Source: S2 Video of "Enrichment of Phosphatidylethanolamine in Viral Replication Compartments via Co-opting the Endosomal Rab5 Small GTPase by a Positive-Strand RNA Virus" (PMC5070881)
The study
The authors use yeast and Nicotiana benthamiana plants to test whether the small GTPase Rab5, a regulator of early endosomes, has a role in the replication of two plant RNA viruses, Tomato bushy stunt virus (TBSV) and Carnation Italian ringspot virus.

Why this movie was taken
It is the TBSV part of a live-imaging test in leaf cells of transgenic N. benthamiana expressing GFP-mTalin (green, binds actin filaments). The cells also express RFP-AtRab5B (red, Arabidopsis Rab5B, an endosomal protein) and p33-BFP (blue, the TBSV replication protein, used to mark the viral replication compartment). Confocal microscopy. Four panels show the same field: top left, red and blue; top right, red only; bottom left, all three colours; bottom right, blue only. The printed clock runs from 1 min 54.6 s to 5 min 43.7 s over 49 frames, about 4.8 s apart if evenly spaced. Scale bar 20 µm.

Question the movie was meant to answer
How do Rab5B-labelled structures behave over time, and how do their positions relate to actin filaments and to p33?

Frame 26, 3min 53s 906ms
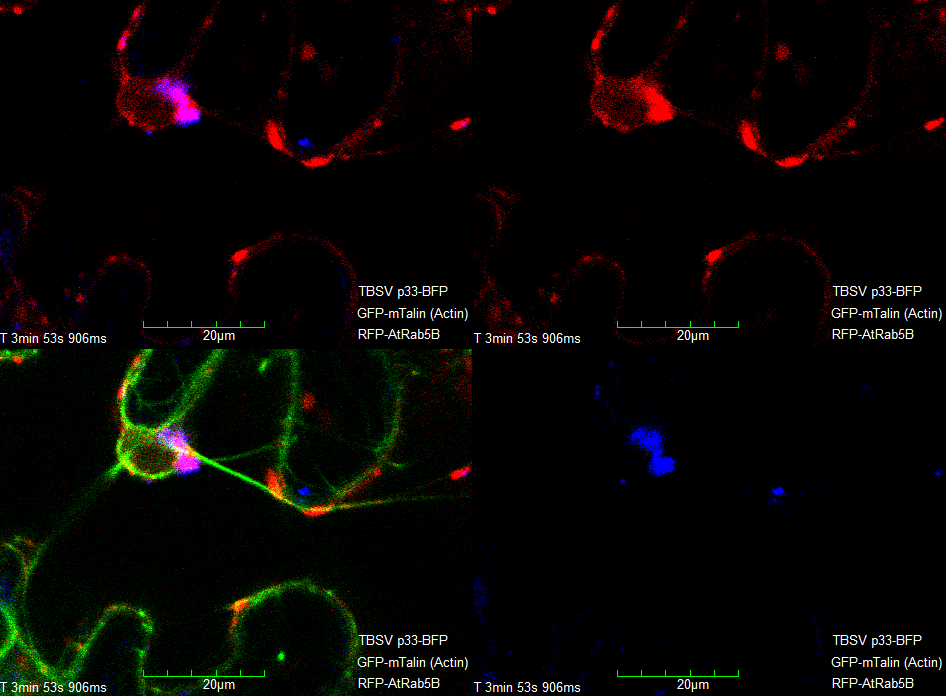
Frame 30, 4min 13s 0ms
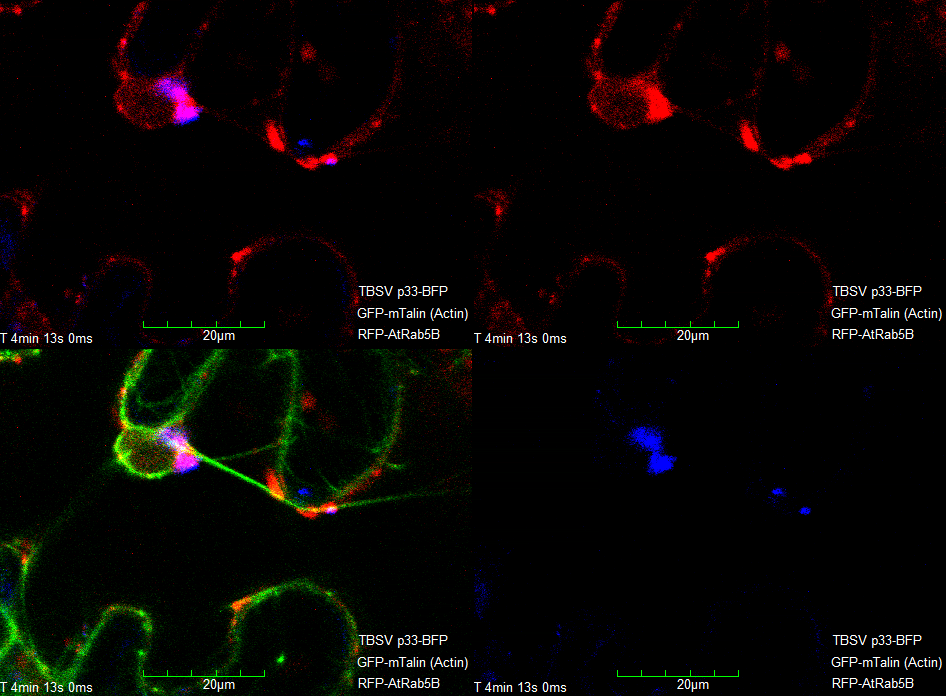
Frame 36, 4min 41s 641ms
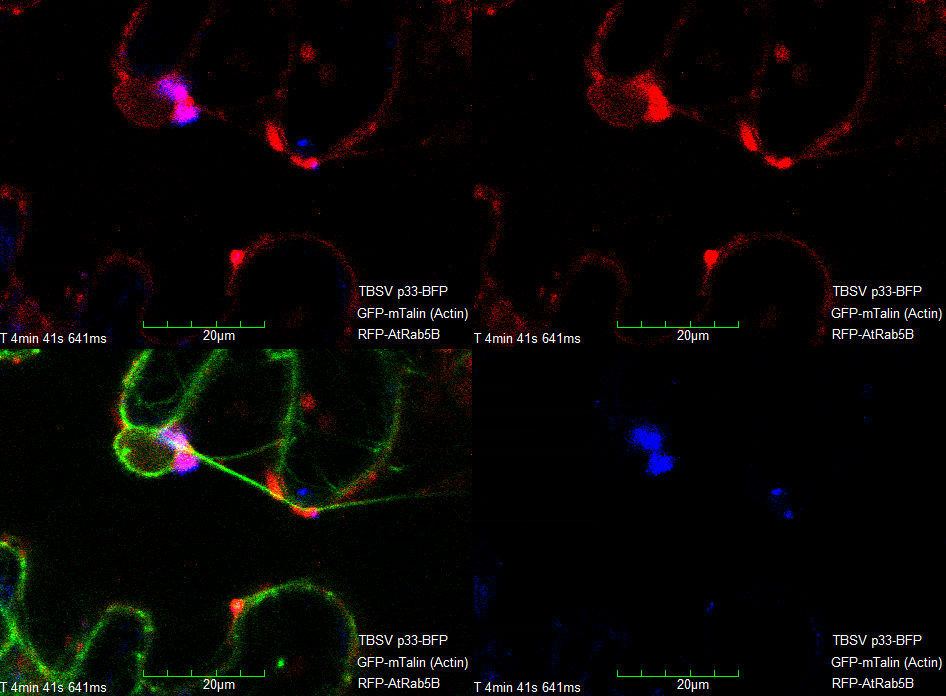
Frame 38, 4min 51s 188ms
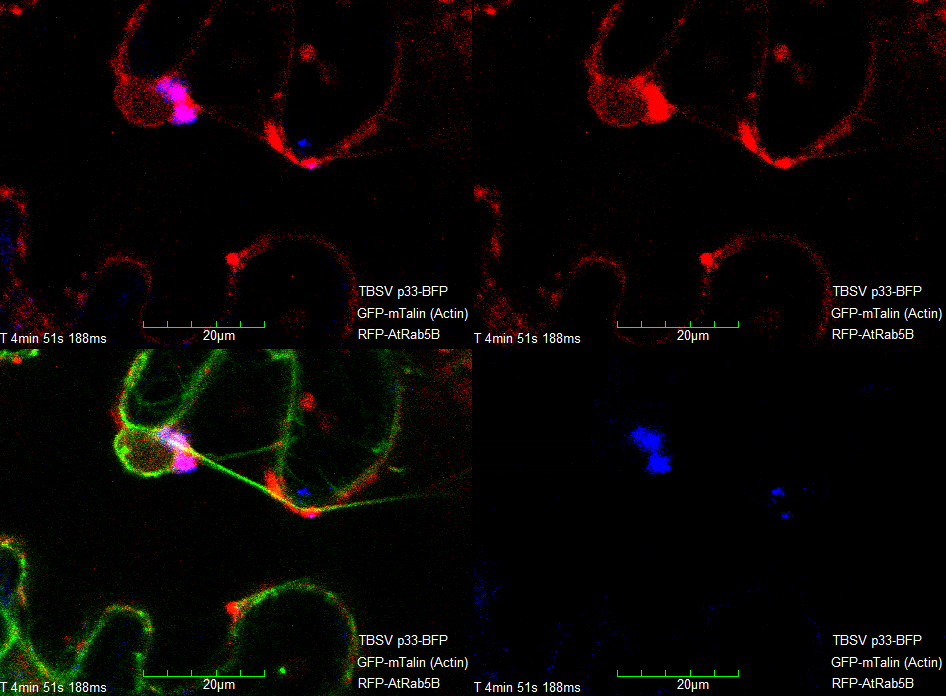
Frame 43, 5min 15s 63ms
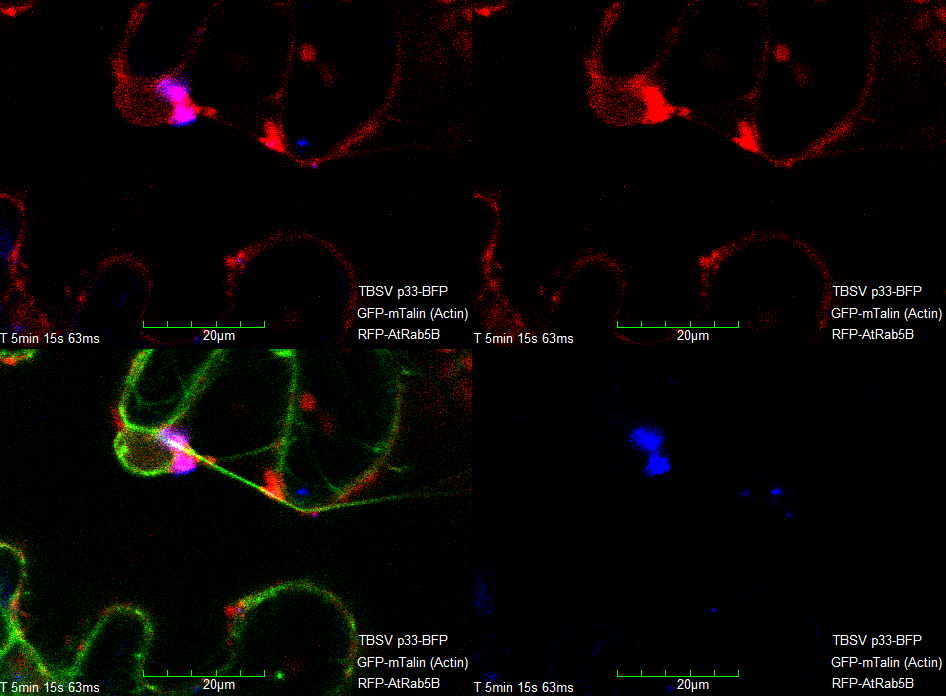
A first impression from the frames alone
A moving Rab5B body carries p33, which then divides: part travels on to the replication compartment and part stays behind. p33 and Rab5B share one trajectory to the bend. The p33 spot then becomes two: one moves with most of the Rab5B to the edge of the lower mass, and one stays with little Rab5B. The cargo may be several small replication compartments tethered to an endosome, with only the Rab5B-rich part competent for onward travel. True membrane fission is also possible. Identity is inferred across 4.8 s gaps.

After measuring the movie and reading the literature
Viral protein rides an endosome, then part is dropped
In one event in one leaf cell, a patch of viral replication protein moves beside a Rab5-labelled body, stalls for about 40 seconds, and then separates: one part reaches the edge of the viral replication compartment and a smaller part stays behind.

What cannot be tested comes first: this movie has no membrane or peroxisome marker, one focal plane and 4.8 s sampling. Of two pixel tests for mechanism, signal conservation failed and the two-spot fit was ambiguous.

What is seen is one event in one cell. A p33 patch enters beside a Rab5B body at frame 26, moves at 1.1-1.7 µm/s, and nearly stops at a bend for about 40 s. Between frames 38 and 39 it becomes two spots about 3.3 µm apart, with near-background signal between them. One travels with a Rab5B body and from frame 45 stays as a separate spot beside the lower p33 mass; merging is not seen. The other stays at the bend in all 11 remaining frames, brighter than each of 487 control apertures. The first reader's observation is real.

Two Rab5B bodies are involved, not one. One without detectable p33 arrives first, and the p33 carrier comes up behind. Two then leave, the first without detectable p33, the second with it. Which is which through the stall is inferred from order. The red that moved on was therefore not all attached to p33.

Bleed-through and bleaching are unlikely. p33 signal triples on the approach and falls about 40% during the stall, so focus changes are likely and an overlapping second body remains possible.

I favour, at about 55%, several small p33 structures on the side of one Rab5B body, one of which came loose. p33 is offset on the approach and looks bilobed at frames 28 and 32. Against this, a static p33 spot also fits two peaks, and the last three frames before the split fit no better than that reference. Fission stands at about 25%. That only the Rab5B-rich part is competent to travel is not supported by a single event.

In S3, CIRV p36 spots travel with Rab5 bodies. Co-transport therefore appears in 1 of 2 other movies and separation in 0 of 2; S1 is not a real test. Most moving S3 bodies seem to carry some p36, so the p33-free arrival should not be generalised.

The paper plots the final leg: Fig 6E matches frames 40-45, and its model has p33 capturing the endosome. The passages read do not mention the travelling p33 spot, its separation or the remnant. Later papers repeat delivery of Rab5 endosomes along actin. What is left as new is one directly seen partial delivery, modest in weight.

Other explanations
1. Fission of one p33-bearing membrane, about 25%. For: one peak just before, two after; two-spot evidence is weak in frames 36-38. Against: bilobed shape at frames 28 and 32; signal not conserved. Not excluded at 4.8 s sampling.

2. Independent p33 bodies overlapping in projection, or one coming into focus at the bend, about 17%. For: single plane; p33 signal rises and falls strongly along the track, so focus changes are likely. Against: the bend has no comparable p33 in frames 1-31 and the stationary spot appears within 6 px of the stalled cargo.

3. Bleed-through, autofluorescence or noise, about 3%. Against: the p33-free body and the red bar give little blue (bar 69-645 against red about 37.6k), and the stationary spot exceeds all 487 controls in 11 of 11 frames. Autofluorescence itself has no unlabelled control here.

p33 transfer between the two red bodies: the first to leave had almost none, so transfer onto it is not supported. The p33 offset turns from trailing to leading at frame 44; rotation or channel lag could do this, and the static red bar distorts that centroid.

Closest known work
NEAREST OPENED: PMC5070881 (source). Same: these Rab5B bodies reaching the compartment along actin, and p33-Rab5 capture as a model. Left as new: one p33 spot directly seen riding with a Rab5B body and separating, with a part left behind.

PMC4749184 (opened by keyword): p33 sites near actin; myosin XI-K needed. No tracked dividing p33 body found.
PMC8260003 (opened by keyword): states that stabilised actin delivers Rab5 endosomes and retromer carriers. No separation found.
PMC6342326 (opened by keyword): Vps34 needed to recruit Rab5 endosomes. No live separation found.
PMC7997005 (opened by keyword): Fis1 co-opted; passages returned were references only, so it does not settle fission.
PMC3656112 (opened by keyword): potyvirus 6K2 vesicles, actomyosin-dependent, fuse at chloroplasts. Analogue only.
PMC9882315 and PMC5176036 (abstracts only, not opened): fungal peroxisomes or Woronin bodies hitchhike on early endosomes; a lead.
The tombusvirus retromer paper (PNAS, cited) was not found by search and not read.

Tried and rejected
Bleed-through: rejected by p33-free red bodies. Noise: rejected by 487 control apertures. Bleaching as cause of p33 loss: rejected by the static spot. Pre-existing p33 at the bend: rejected by frames 1-31. Conservation as proof of fission: failed. Two-spot fit as proof of two compartments: ambiguous, since the static reference also prefers it and frames 36-38 are no better. Drift: the blue-mass correlation gave 0-2 px in y and -1 to -5 px in x, so the mass shifts or changes shape slightly; the static p33 spot stays within about 2 px. Gain of p33 in the whole lower mass on arrival: not detectable over its fluctuations. Division in S3: p36 spots co-travel and one looks bilobed, but no clean separation was traceable by eye. The fraction of Rab5B bodies carrying p33 or p36 was not counted; by eye most moving bodies in S3 frames 91-102 show some p36, which argues against generalising from the p33-free body.

